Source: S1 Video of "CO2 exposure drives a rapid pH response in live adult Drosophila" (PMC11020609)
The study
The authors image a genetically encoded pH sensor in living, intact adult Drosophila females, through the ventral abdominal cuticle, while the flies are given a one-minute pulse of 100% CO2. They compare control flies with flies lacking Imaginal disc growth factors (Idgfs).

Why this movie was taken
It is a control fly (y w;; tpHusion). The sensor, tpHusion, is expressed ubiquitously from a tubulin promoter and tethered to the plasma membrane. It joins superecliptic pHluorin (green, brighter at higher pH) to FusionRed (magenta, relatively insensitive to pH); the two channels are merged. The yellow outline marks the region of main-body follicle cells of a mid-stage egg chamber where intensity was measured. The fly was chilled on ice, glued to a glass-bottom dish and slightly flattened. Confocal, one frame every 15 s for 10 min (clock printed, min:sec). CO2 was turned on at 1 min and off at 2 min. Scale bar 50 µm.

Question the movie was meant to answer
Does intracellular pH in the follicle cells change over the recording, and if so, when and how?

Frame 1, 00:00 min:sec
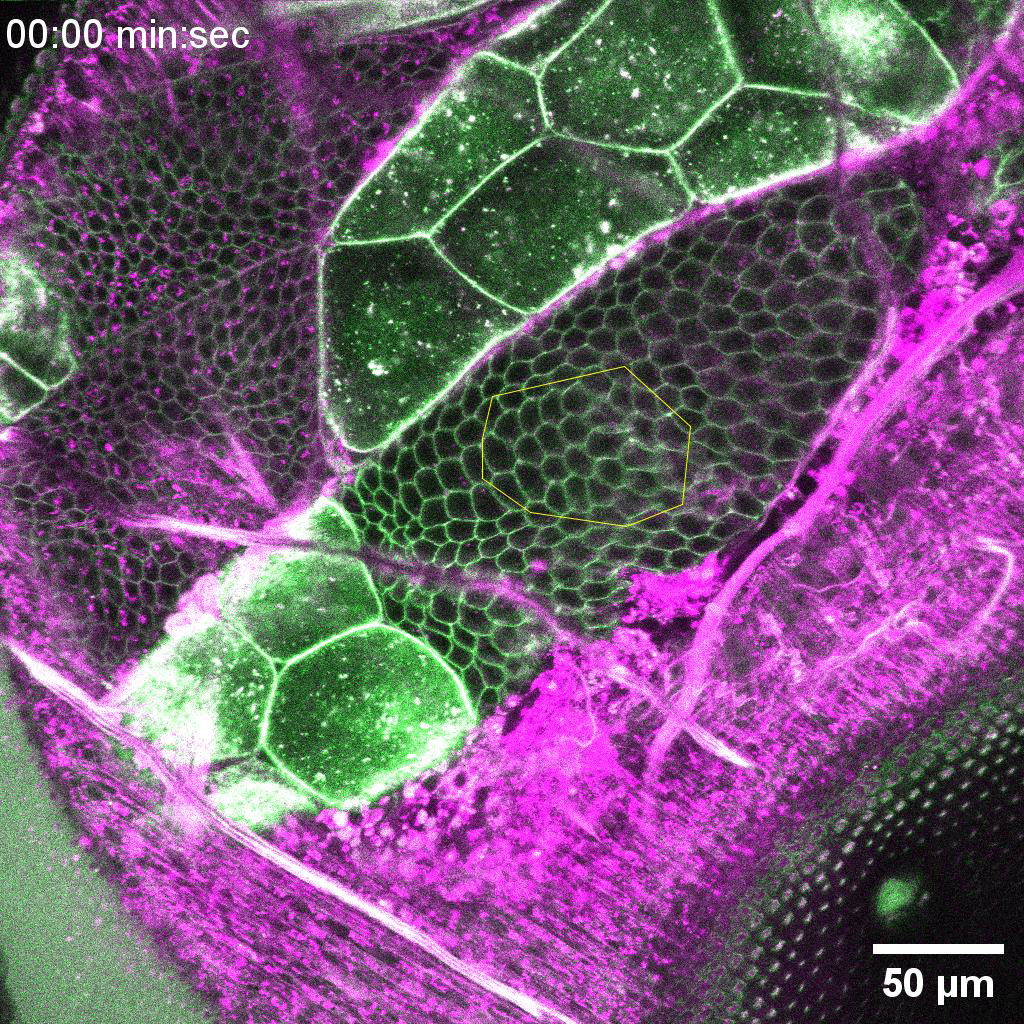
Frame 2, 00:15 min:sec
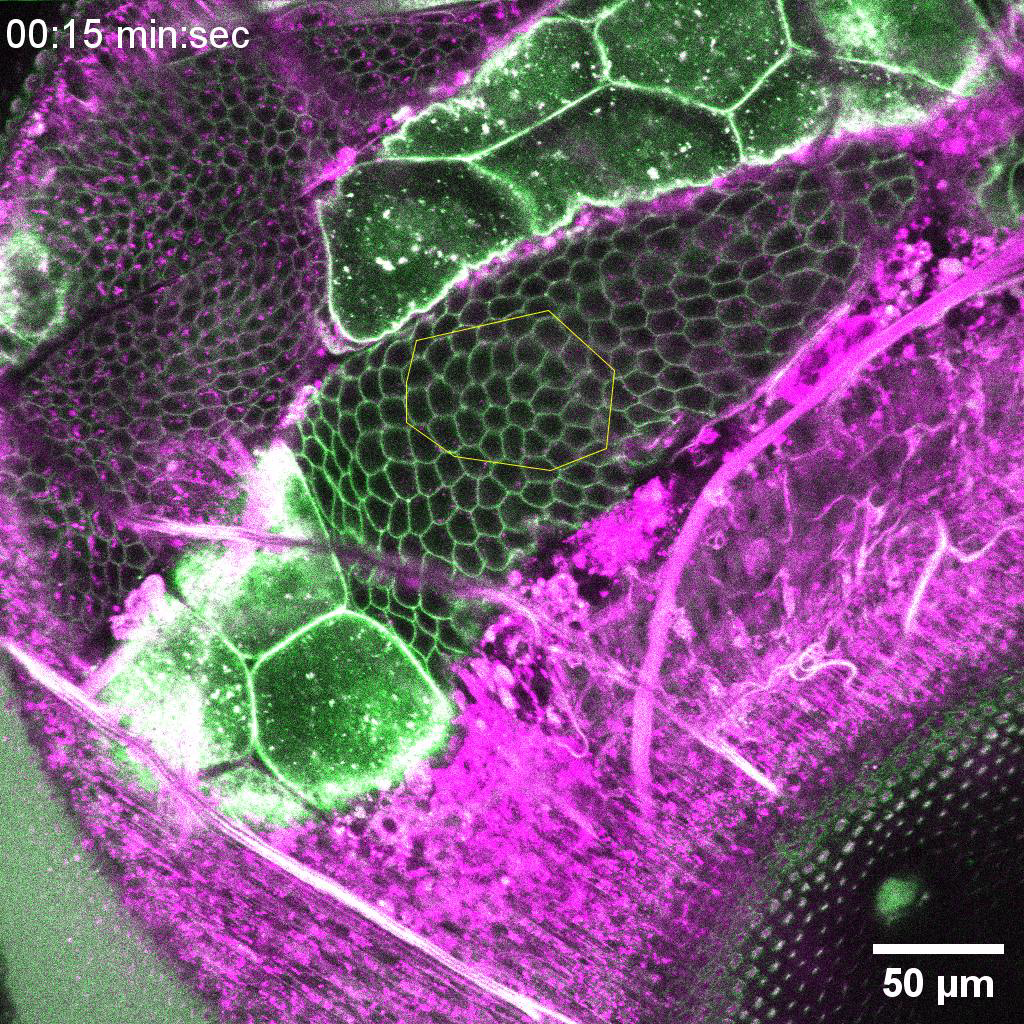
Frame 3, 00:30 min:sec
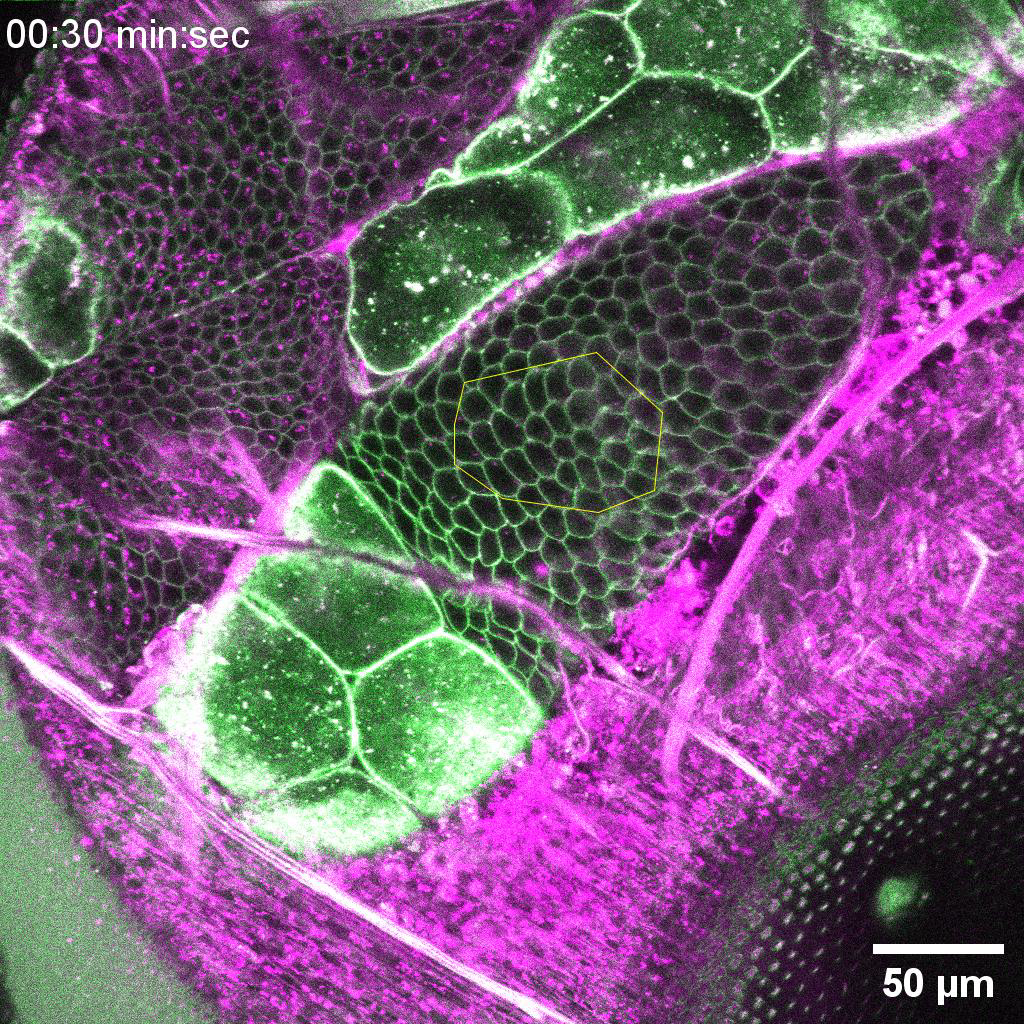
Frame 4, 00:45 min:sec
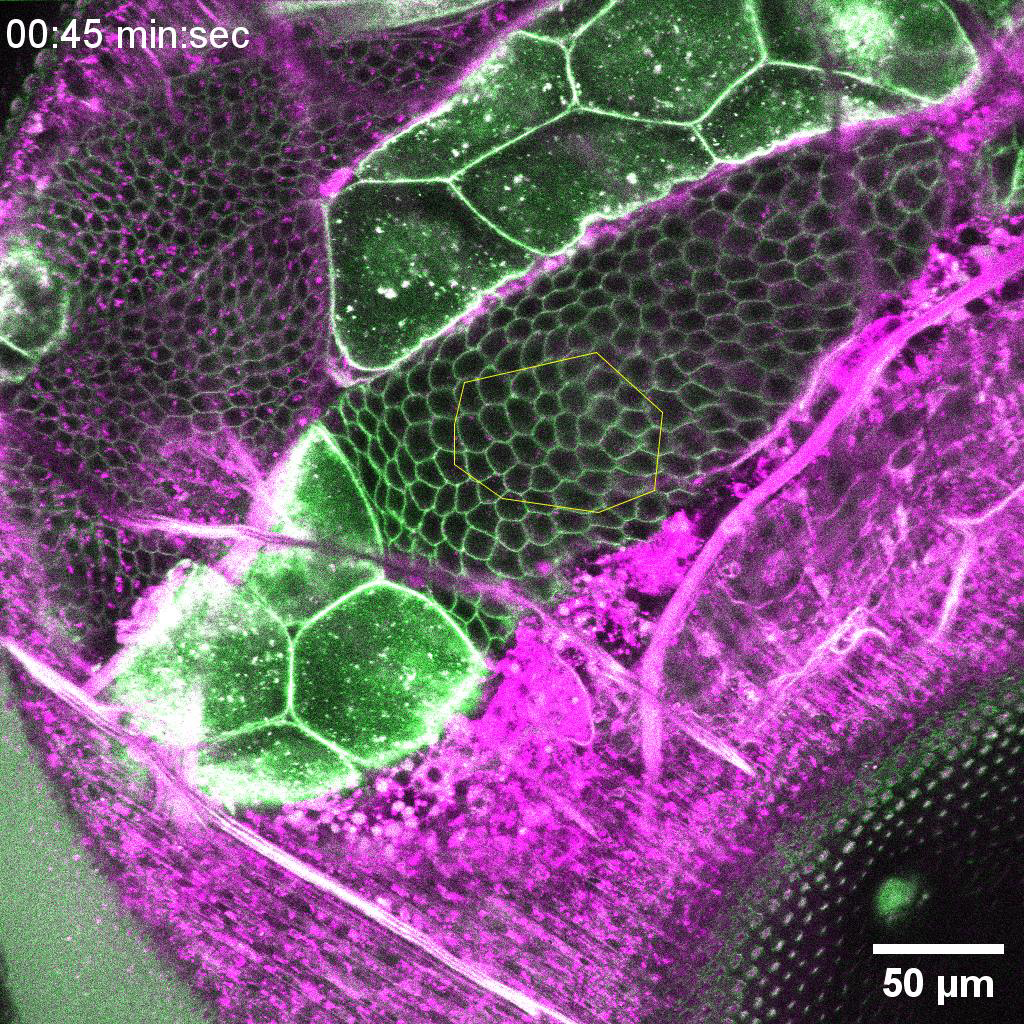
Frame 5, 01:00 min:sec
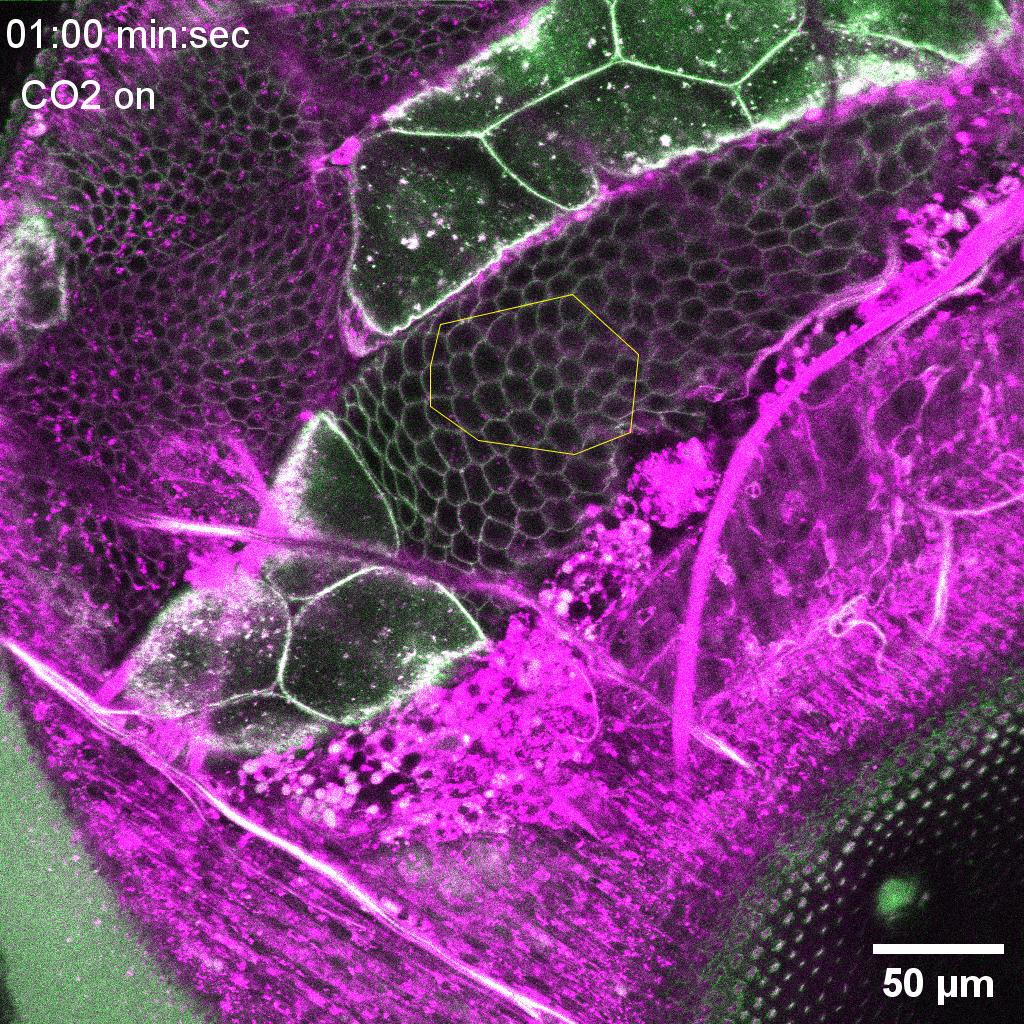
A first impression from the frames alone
The strand and body-wall-side tissue may not return to their resting ratio when the ovary does. Before CO2 (frames 1-4), this tissue and strand look pale in the merge, so pHluorin contributes clearly. They become FusionRed-dominated during CO2. In frames 32-41, when follicle cells are back at their resting ratio, the strand in particular still looks more FusionRed-saturated than at the start. This is a visual judgement, not a measurement. If real, muscle or body-wall cells clear acid more slowly, or reset to a lower pH, than the ovary; muscle metabolism on waking could add acid. Focus changes, different tissue entering the section and FusionRed saturation are serious alternatives.

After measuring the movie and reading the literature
Tissue beside the ovary recovers, somewhat late
After a pulse of CO2, the body-wall tissue beside the ovary in one fly returns to its resting pH signal after trailing the ovary for a minute or two, a bright strand there probably does too, and the order of recovery differs from fly to fly.

The proposed persistent deficit could not be tested where it looks strongest: FusionRed in the strand's core is clipped, and there are no raw stacks, air-only flies or longer recordings. Where it can be tested, it is not supported.

A CO2 pulse acidifies every tissue in view. In S1 the follicle region falls from 1.22 to 0.25, regains 94-98% of rest at 7:00-7:15 and crosses 100% at 8:45, as the paper plots. The body-wall band falls from 0.43 to 0.19, is 88-92% recovered between 6:30 and 8:15, and is back from 8:45-9:00. So it returns. Whether it lags depends on the criterion: more than a minute at 95% of rest, none at 100%.

In the strand about 60% of red pixels are clipped, so its colour follows green. Green is 92-100 at rest, 55-63 at 6:30-7:30 and 77-86 late, so the first reader saw a real green deficit. Unsaturated edge pixels, however, go from 0.25 at 7:00 to 0.31-0.33 from 9:00, against 0.32 at rest. Split by side, the lumen edge trails clearly and the wall edge hardly does. Edges mix with neighbours, and the largest lag falls in frames taken at a shifted plane. The strand is slightly narrower late, so some loss of red may be hidden by clipping. Return of the strand is likely, not proven.

Other flies do not agree. The delay appears in 2 of 4 usable controls, S1 included. In S7 paired strands and bundle reach rest at about 5:15-5:45 and the follicle region between 4:00 and 4:45, but that follicle baseline is a single frame and the lower bundle reaches rest by 5:00; its late ratio of 0.91-0.99 leaves a weak reset possible. In S4 wall and follicle cells recover together, and in S3 strand (7:00) and wall (6:00) lead the follicle cells (8:45). In S5 the little that can be read shows no wall delay. Red bleaching raises late ratios in S3 and S4 and would mask a deficit.

The paper quantifies follicle cells only. The nearest other paper opened, on the sensor, compares resting pH between cell types, not recovery. I found no report of recovery order among tissues in one fly. What is left is a modest, fly-dependent timing difference with unknown cause; muscle or nerve identity and muscle metabolism are untested. Unsaturated two-channel stacks of several flies, with the strand kept in plane, would settle it.

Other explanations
1) Strand resets to a lower pH (first reader). FOR: core green about 83% of rest. In S7 the lower bundle's green is 0.83-0.95 and its unsaturated ratio 0.91-0.99 from 6:45, while that fly's follicle ROI overshoots to 1.17-1.34. AGAINST: S1 unsaturated edges return; S3 strand returns to 1.07-1.17; S7 paired strands reach 1.2-1.4. About 15%.
2) Focus and motion: the ovary shifts during CO2 and the strand is cut at another depth or segment until about 8:00. FOR: scene differs between frames 6 and 33, lag shrinks as the plane returns. AGAINST: the wall ratio, which depth should affect less, also trails. About 40% for the whole S1 lag.
3) FusionRed bleaching: raises G/R, so hides a deficit rather than making one. In S3 wall red fell from about 110 to 85, in S4 71 to about 58, while ratios rose to 1.25-1.3. It weakens every 'full return' in late frames, least in S1 where red changed little.
4) Local supply: slower CO2 washout at the flattened wall. Fits fly-to-fly variation; untested.
5) Acid from muscle activity on waking: untestable, no air-only movie.

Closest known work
Nearest opened: PMC11020609: same movie, CO2 fall and recovery in follicle cells; no other tissue measured. PMC7021318 (passages opened): same sensor; resting pH compared between cell types of dissected tissues; passages show no CO2 pulse and no recovery order. Left as new: only the order of recovery between tissues within one fly, which is not consistent here. PMC4282566 (abstract only): pH fall and recovery in larval motor boutons after stimulation, different trigger. PMC7341674 (abstract only): pH gradients in follicular epithelium, no CO2. Searches on insect hypercapnia, muscle and haemolymph pH gave no comparison of tissues within one fly.

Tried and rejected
Minimum-cost path along the strand strayed into fat body; replaced by hand waypoints with limited perpendicular shift. Frames 28, 30, 33 and 40 of a check still partly stray and are not used for strand-core values. Core ratio rejected because of clipping. Ratio maps in S3-S5 are confounded by motion. S7 follicle baseline rests on frame 1 only, and its ROI was detected in 19 of 41 frames. S5: ROI in 8 frames, one baseline frame; it reads 0.79 at 4:45 when wall regions read 0.91-0.97. S4 striped muscle/cuticle region rose to 1.55 and passed 1.0 at 5:15, ahead of the follicle ROI; likely cuticle glow plus red bleaching. Cuticle in S1 drifts up in green from 161 to about 184, so green gain loss does not explain the strand. Strand in frames 8-16 and 18-24 not measured reliably: out of plane or hidden.

